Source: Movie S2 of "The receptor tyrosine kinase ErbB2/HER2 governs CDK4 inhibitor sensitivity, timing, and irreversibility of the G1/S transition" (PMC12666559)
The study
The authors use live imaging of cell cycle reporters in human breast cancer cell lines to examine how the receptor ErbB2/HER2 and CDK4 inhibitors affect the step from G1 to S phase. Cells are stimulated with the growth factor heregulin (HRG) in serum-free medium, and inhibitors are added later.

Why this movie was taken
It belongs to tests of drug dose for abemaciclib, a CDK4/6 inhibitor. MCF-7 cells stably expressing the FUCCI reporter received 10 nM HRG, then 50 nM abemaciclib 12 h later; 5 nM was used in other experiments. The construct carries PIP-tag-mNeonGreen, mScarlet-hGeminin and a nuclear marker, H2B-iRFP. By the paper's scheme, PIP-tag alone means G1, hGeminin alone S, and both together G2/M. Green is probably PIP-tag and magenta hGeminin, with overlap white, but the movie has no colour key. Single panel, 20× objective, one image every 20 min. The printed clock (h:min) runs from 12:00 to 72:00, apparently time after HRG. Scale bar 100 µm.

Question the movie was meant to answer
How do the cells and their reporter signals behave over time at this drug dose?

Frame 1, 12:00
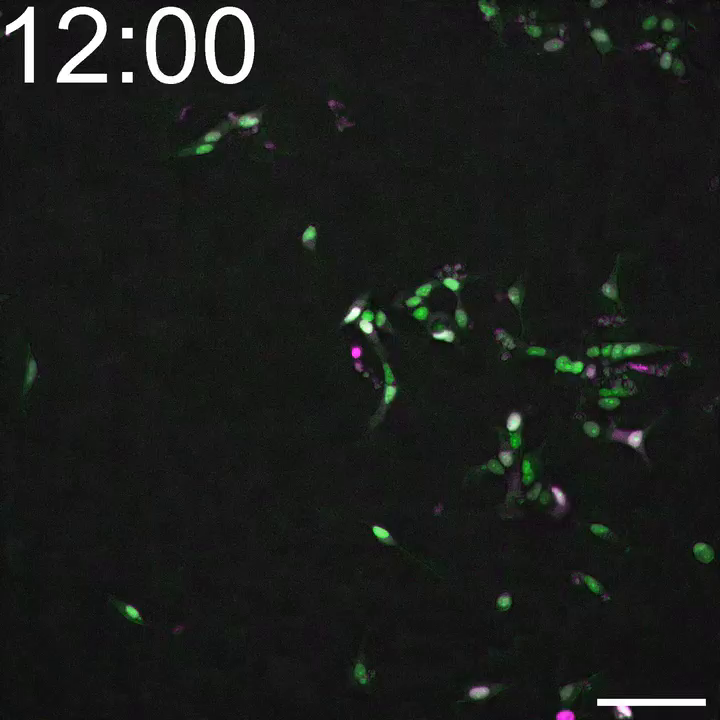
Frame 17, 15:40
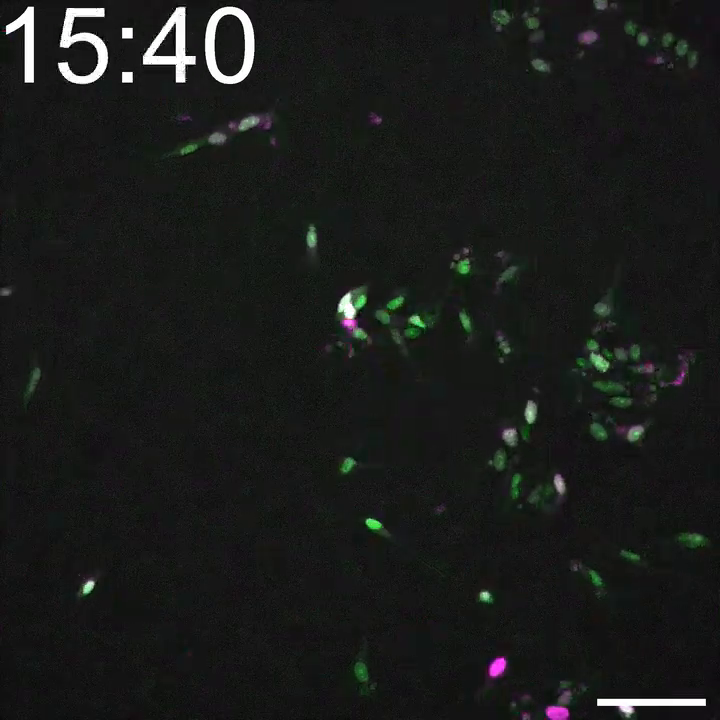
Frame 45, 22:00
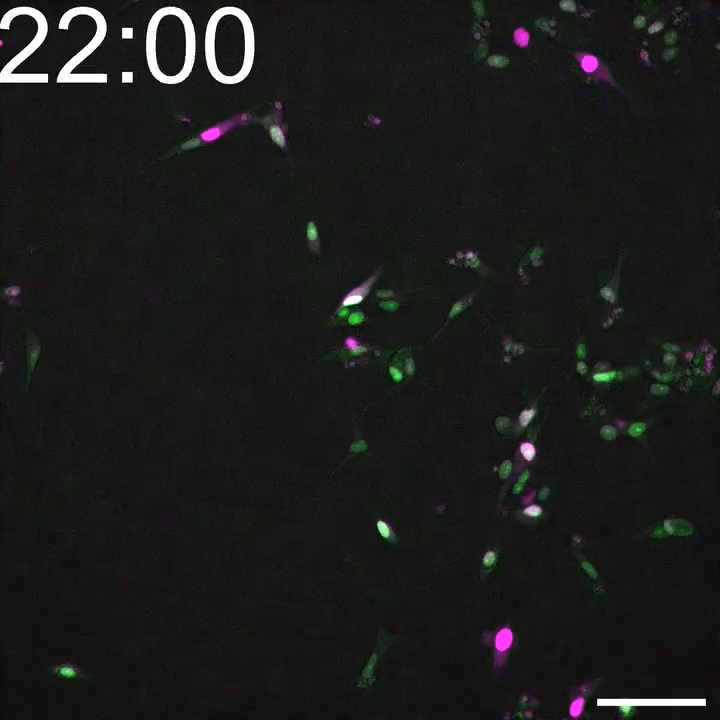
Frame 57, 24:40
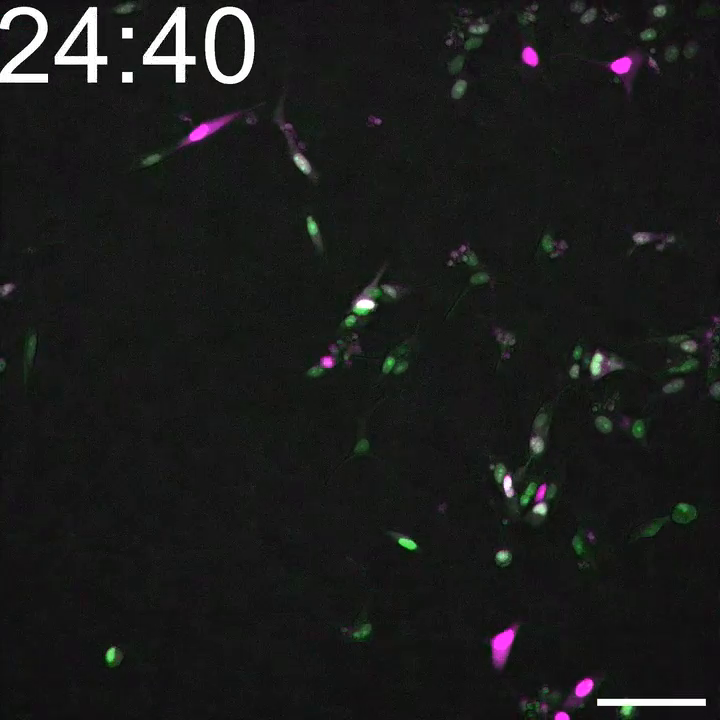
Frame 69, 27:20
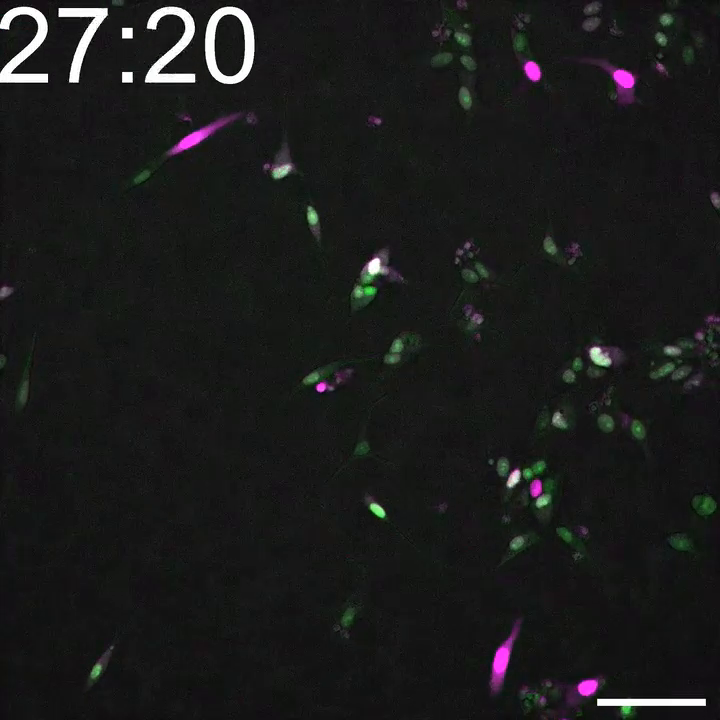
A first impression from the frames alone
Tracked mitoses come from hGeminin-only cells, while tracked double-positive cells do not divide. Seen: the dividing cells were bright in hGeminin with little or no PIP-tag until rounding. Double-positive cells either lost PIP-tag (for example the lower-edge and upper-chain cells early on), lost hGeminin, or stayed mixed without dividing. The paper's scheme calls double-positive cells G2/M. Inference: here many double-positive cells may be late G1 with geminin accumulating before replication, so snapshot scoring could count blocked G1 cells as G2/M. Alternatively, saturated hGeminin hides returning PIP-tag in real G2 cells.

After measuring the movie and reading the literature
Double-labelled cells may not be near division
In a movie of breast cancer cells given a CDK4 inhibitor, 23 of 27 cells that could be followed through the key hours showed both cell-cycle labels without first passing through the geminin-only state expected of DNA copying, and 18 of them then went back to the G1 colour, so some cells scored as G2/M from one picture may still be in G1; DNA content was not measured.

The deciding tests, EdU and DNA content on double-positive cells, an untreated movie and unclipped channels, could not be run. Everything about G1 or G2 identity is therefore inference.

In this reporter, S phase destroys PIP-tag, geminin accumulates, and PIP-tag returns in G2. The first reader saw dividing cells come from geminin-only cells while double-positive cells did not divide.

Dividing cells in S2: five were followed to rounding, three with clear daughters, and all five had been geminin-only for about 15-22 h. Geminin is clipped in these nuclei. Beneath it, green rises hours before rounding in two of five, only 1-2 h before in one, at rounding in one, and is confounded in one. The paper's control trace shows such a G2 return, so the lack of a visible white phase is probably partly display. The lower-edge cell, counted as a mitosis, did not divide: it lost geminin after about 48 h without rounding, resembling published exit from S/G2.

Double-positive cells in S2: 2 of 64 tracks with a continuous double-positive run also had a geminin-only run; a looser count gives 9 of 73. None was seen to divide directly, but tracks break at rounding and not all were inspected. Their geminin is weak and their number flat, so contrast stretching is as good an explanation as biology here.

Movie S1, with a different drug, is the stronger case. Double-positive nuclei rise from 2 to 145 of 232 at 24 h and fall to 11 by 40 h. Of 27 cells followed through 18-36 h, 23 became double-positive with no geminin-only phase, 18 of them returned to green, and one showed a PIP-tag dip. Against this, 27 is a small subset of 441 tracks and 4 of 161 longer tracks did show a geminin-only run. Since the reporters share one transcript, selective loss of geminin points to regulated degradation. Reversible APC/C inactivation before commitment, reported when CDK4/6 is inhibited (Liu et al.), is the nearest known result and makes this a new case of a known kind.

The paper scores both labels as G2/M. By eye, its 32 h CDK4-inhibitor bar is mostly G2/M with little S, compatible with miscounting but not proof. Figures 1, 3, S1 and S4 were viewed; Figures 2, 4-7 were not, so a treatment there cannot be excluded.

Seen: state sequences, the S1 wave, the non-dividing lower-edge cell. Untested: DNA content, APC/C activity, any change to the paper's percentages.

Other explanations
A. Contrast stretching shows basal hGem as white. For: S2 red background is 22 against 6 in S1, flat DP frequency, weak red. Against: S1 rises and falls several-fold. Probability 0.45 for S2, 0.15 for S1.
B. True G2 cells, arrested or leaving the cycle by APC/C reactivation (PMC10338338). For: the lower-edge S2 cell lost hGem without mitosis. Against: no preceding PIP-negative phase in 23 of 24 DP tracks in S1; but cells that replicated before 12 h are not excluded. Probability 0.15 for followed DP cells; 0.6 for that one cell.
C. Green bleed-through into red. Against: bright green nuclei with little red coexist, and red falls while green stays. 0.03.
D. Drug, stress or dying-cell signal in red. For: some S1 cells also fill the cytoplasm, and cells round or die around the wave. Against: mainly nuclear, then cleared. Not tested with a drug-only, reporter-free control. 0.1.
E. PIP-tag not degraded in S phase. Against: other cells in the same fields clear it. EdU needed. 0.07.
F. Tracking swaps: change the counts, not the field-wide S1 wave.

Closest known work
NEAREST, opened: PMC7576148, Liu et al. 2020. With CDK4/6 inhibited, APC/C-Cdh1 (geminin reporter) is inactivated before Rb and remains reversible until Rb inactivation. Same: reversible geminin rise before commitment. What is left as new: seeing it, if it is the same thing, with a retained PIP-tag in HRG-stimulated MCF-7 as a wave at 20-32 h, and the consequence for calling G2/M from snapshots.
PMC12488482 (opened): transient APC/C inactivation with geminin pulse at G0/G1. Differs: hours after mitogen, unaffected by CDK4/6 inhibition.
PMC10338338 (opened): APC/C reactivation without mitosis, 4N G0-like state. Fits the lower-edge cell; an alternative for others.
PMC11564245 (opened): PIP-FUCCI in endothelial cells; DP cells are G2, mostly EdU-negative. The standard reading, against mine; but EdU-negativity alone does not separate G1 from G2.
Abstracts only: PMC8596008, PMC12871375, PMC12316910.

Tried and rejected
Lower-edge cell as a mitosis: rejected, fades without rounding. Bottom cell: rejected, leaves the field. Green near 60 inside magenta nuclei as residual PIP-tag: rejected as the likely reading, since a colour-matrix mismatch predicts 58 for zero signal; the mismatch is assumed. First tracker: identity jumps, rebuilt; swaps remain possible. H2B shown in grey as the cause of white nuclei: rejected, pure green nuclei exist and rounded cells show no white chromosomes. DP cell near (550,500), rounding at frames 119-130, as a DP mitosis: not established, it reflattens with no clear daughters. My earlier statement that green rises before rounding in at least four cells was too strong; it is clear in 2 of 5.

